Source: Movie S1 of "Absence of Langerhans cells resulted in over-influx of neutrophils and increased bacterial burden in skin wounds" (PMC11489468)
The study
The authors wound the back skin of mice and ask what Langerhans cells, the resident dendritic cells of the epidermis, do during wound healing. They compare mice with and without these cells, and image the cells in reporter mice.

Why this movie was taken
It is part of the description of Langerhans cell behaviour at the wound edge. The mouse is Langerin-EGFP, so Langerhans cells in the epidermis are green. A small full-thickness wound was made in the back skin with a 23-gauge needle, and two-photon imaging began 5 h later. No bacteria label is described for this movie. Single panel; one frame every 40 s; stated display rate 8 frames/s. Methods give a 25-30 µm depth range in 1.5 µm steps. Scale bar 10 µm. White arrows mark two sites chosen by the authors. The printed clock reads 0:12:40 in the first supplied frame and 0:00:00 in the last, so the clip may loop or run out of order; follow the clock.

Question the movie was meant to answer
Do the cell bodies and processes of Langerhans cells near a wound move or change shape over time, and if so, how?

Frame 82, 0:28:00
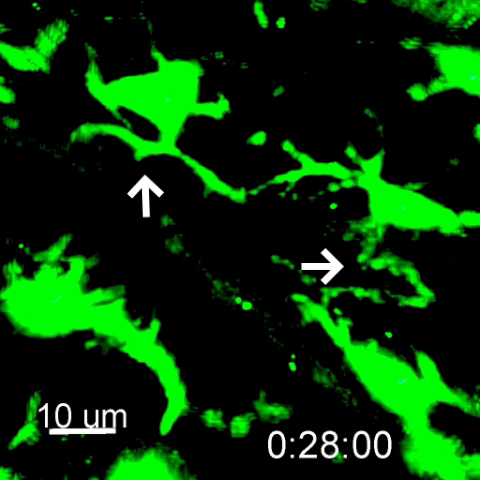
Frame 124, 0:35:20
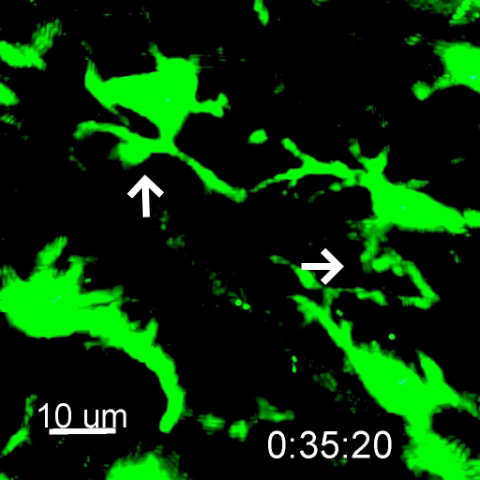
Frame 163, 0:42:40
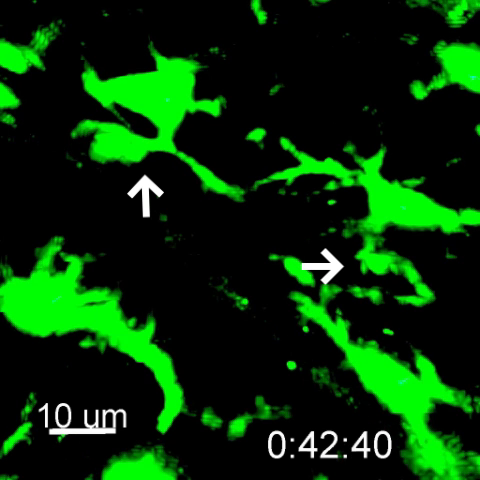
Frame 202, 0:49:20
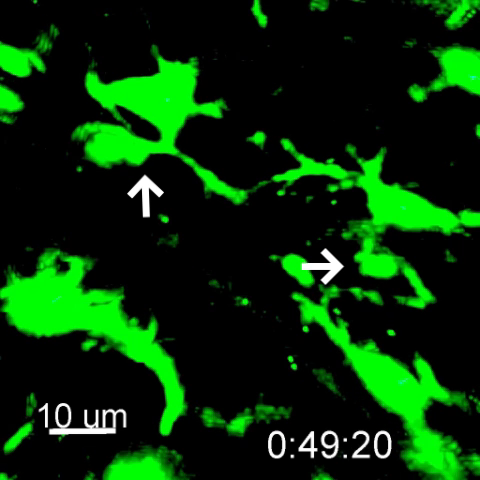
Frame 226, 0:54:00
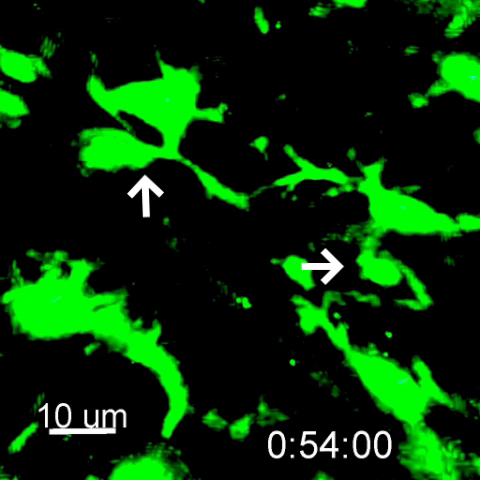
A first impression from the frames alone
A new lobe runs alongside an existing arm, leaves a narrow slit, then closes onto it like a slow cup. Frames: after the early burst the lobe does not spread radially. It advances parallel to the curved arm, with a dark slit between them around 0:35-0:40. The slit narrows, and by about 0:54:00 lobe and arm form one club. Inference: the paired lips could be closing on something unlabelled, as in phagocytosis or engulfment of keratinocyte debris, over roughly 20 min. That would give the wrapping description a concrete mechanism. No target is visible, and the saturated projection could hide a contained void.

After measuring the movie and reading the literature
Skin immune cell bulb fills beside fixed arm
In one Langerhans cell near a wound, a bulb grows along an existing arm until the two nearly merge in the image; the arm does not move toward it and nothing is seen being swallowed, so a closing cup is not shown.

What could not be tested comes first: the movie is a clipped projection with one label, so depth, cargo and wound dependence are all open.

In the Langerhans cell at the first arrow, a spur in a dendrite fork swells into a bud from about 0:28, pauses, then surges along a curved arm from about 0:35. A dark slit separates lobe and arm for several minutes and then mostly fills. Fork area rises from about 13 to 54 square micrometres while the cell body loses under 10% of its area. The first reader saw this correctly, except that merger is not complete: a shallow groove remains near the outer end at frames 257-278.

The cup interpretation is a single-event claim, and it fails its main test in 1 of 1 events. While most of the slit fills (frames 89-188), the arm's upper edge stays within about half a micrometre whichever of three structures is used for registration, and before contact its lower edge moves slightly away from the lobe. The slit fills from fork to tip as the lobe passes. Later the arm and neck shift together relative to neighbouring cells and the arm's outer end comes down, so stillness is claimed only for that window. Engulfment by the lobe alone against a still arm is not excluded.

I favour one-sided bulb growth. Three other bulbs are visible in the same movie, but a blind gain map recovers only 3 of the 4, two of them weakly, so I do not claim a general behaviour. Swelling is inferred, and its cause is untested.

The authors' arrow marks this event; they call it a 'wrapping maneuver' that is 'indicative of phagocytosing large particles'. Fig. 5, viewed whole and enlarged, and the graphical abstract do not show or measure it. Thus the engulfment idea is already in the source paper, and this movie does not demonstrate it. Movie S2, one cell with bacteria, shows no comparable lobe and is a weak control.

Outside the source, the nearest opened paper has zebrafish Langerhans cells engulfing labelled keratinocyte debris with a single dendrite. What is left as new is small: the time course and the non-converging arm.

One detail keeps wrapping alive. Before the lobe starts, a faint speckled arc outlines a dark oval that the lobe later fills. This is one site, chosen after seeing it. Unclipped single planes with a keratinocyte membrane label would decide.

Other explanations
1. Two lips closing on an unlabelled target: about 10%. For: arm and lobe flank a gap that fills, and the arm's outer end comes down late. Against: no convergence in frames 89-188, no target, no void seen (weak, since the display is clipped). One-sided engulfment against a still arm is not excluded. 
2. Lobe fills a pre-outlined pocket or follows an unlabelled body: about 15%; see novel_case. 
3. Overlap at different depths: can be true with any of these; cannot be tested in a saturated projection. The thin groove that persists on the bright club to frames 257-278 fits it. 
4. Drift, focus or display change as the whole cause: under 3%. Soma area is nearly constant and growth is local; the field shift comes after most of the filling. 
5. Activation rounding or imaging stress as the cause of bulbs: untested; compatible with Fig. 5D-E.

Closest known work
Nearest: PMC11489468 (source, passages and Fig. 5 opened): the same event, named a wrapping maneuver. Left as new: only kinetics and the correction that the arm does not converge. 
Nearest elsewhere: PMC12516128 (passages opened): zebrafish Langerhans cells engulf laser-damaged keratinocyte debris, 82.5% by one long dendrite while distal dendrites retract; known target, unlike here. 
PMC10110399 (passages opened): zebrafish Langerhans cells engulf labelled axon debris. 
PMC7250868 (passages opened): activated microglia form phagocytic cups, one example forming and retracting in about 4 min in slices; here the bulb persists to the end and no cup is resolved. 
PMC12154774 (passages opened): activation and positioning of mouse Langerhans cells after injury; no such lobe in the passages read.

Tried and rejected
Misplaced boxes for other bulbs redone with arrows masked. First kymographs covered only the lower lobe. Counting open 'mouth' columns was too noisy. Groove values at x=100 after frame 176 in a check were edge values, withdrawn and remeasured. 'Arm fixed throughout' narrowed to frames 89-188 after two further registrations. 'Three other bulbs' cut to 3 of 4 bulbs in all by blind gain map. Search for a void in the club: none convincing, but clipping makes this weak. S2 as control: weak.

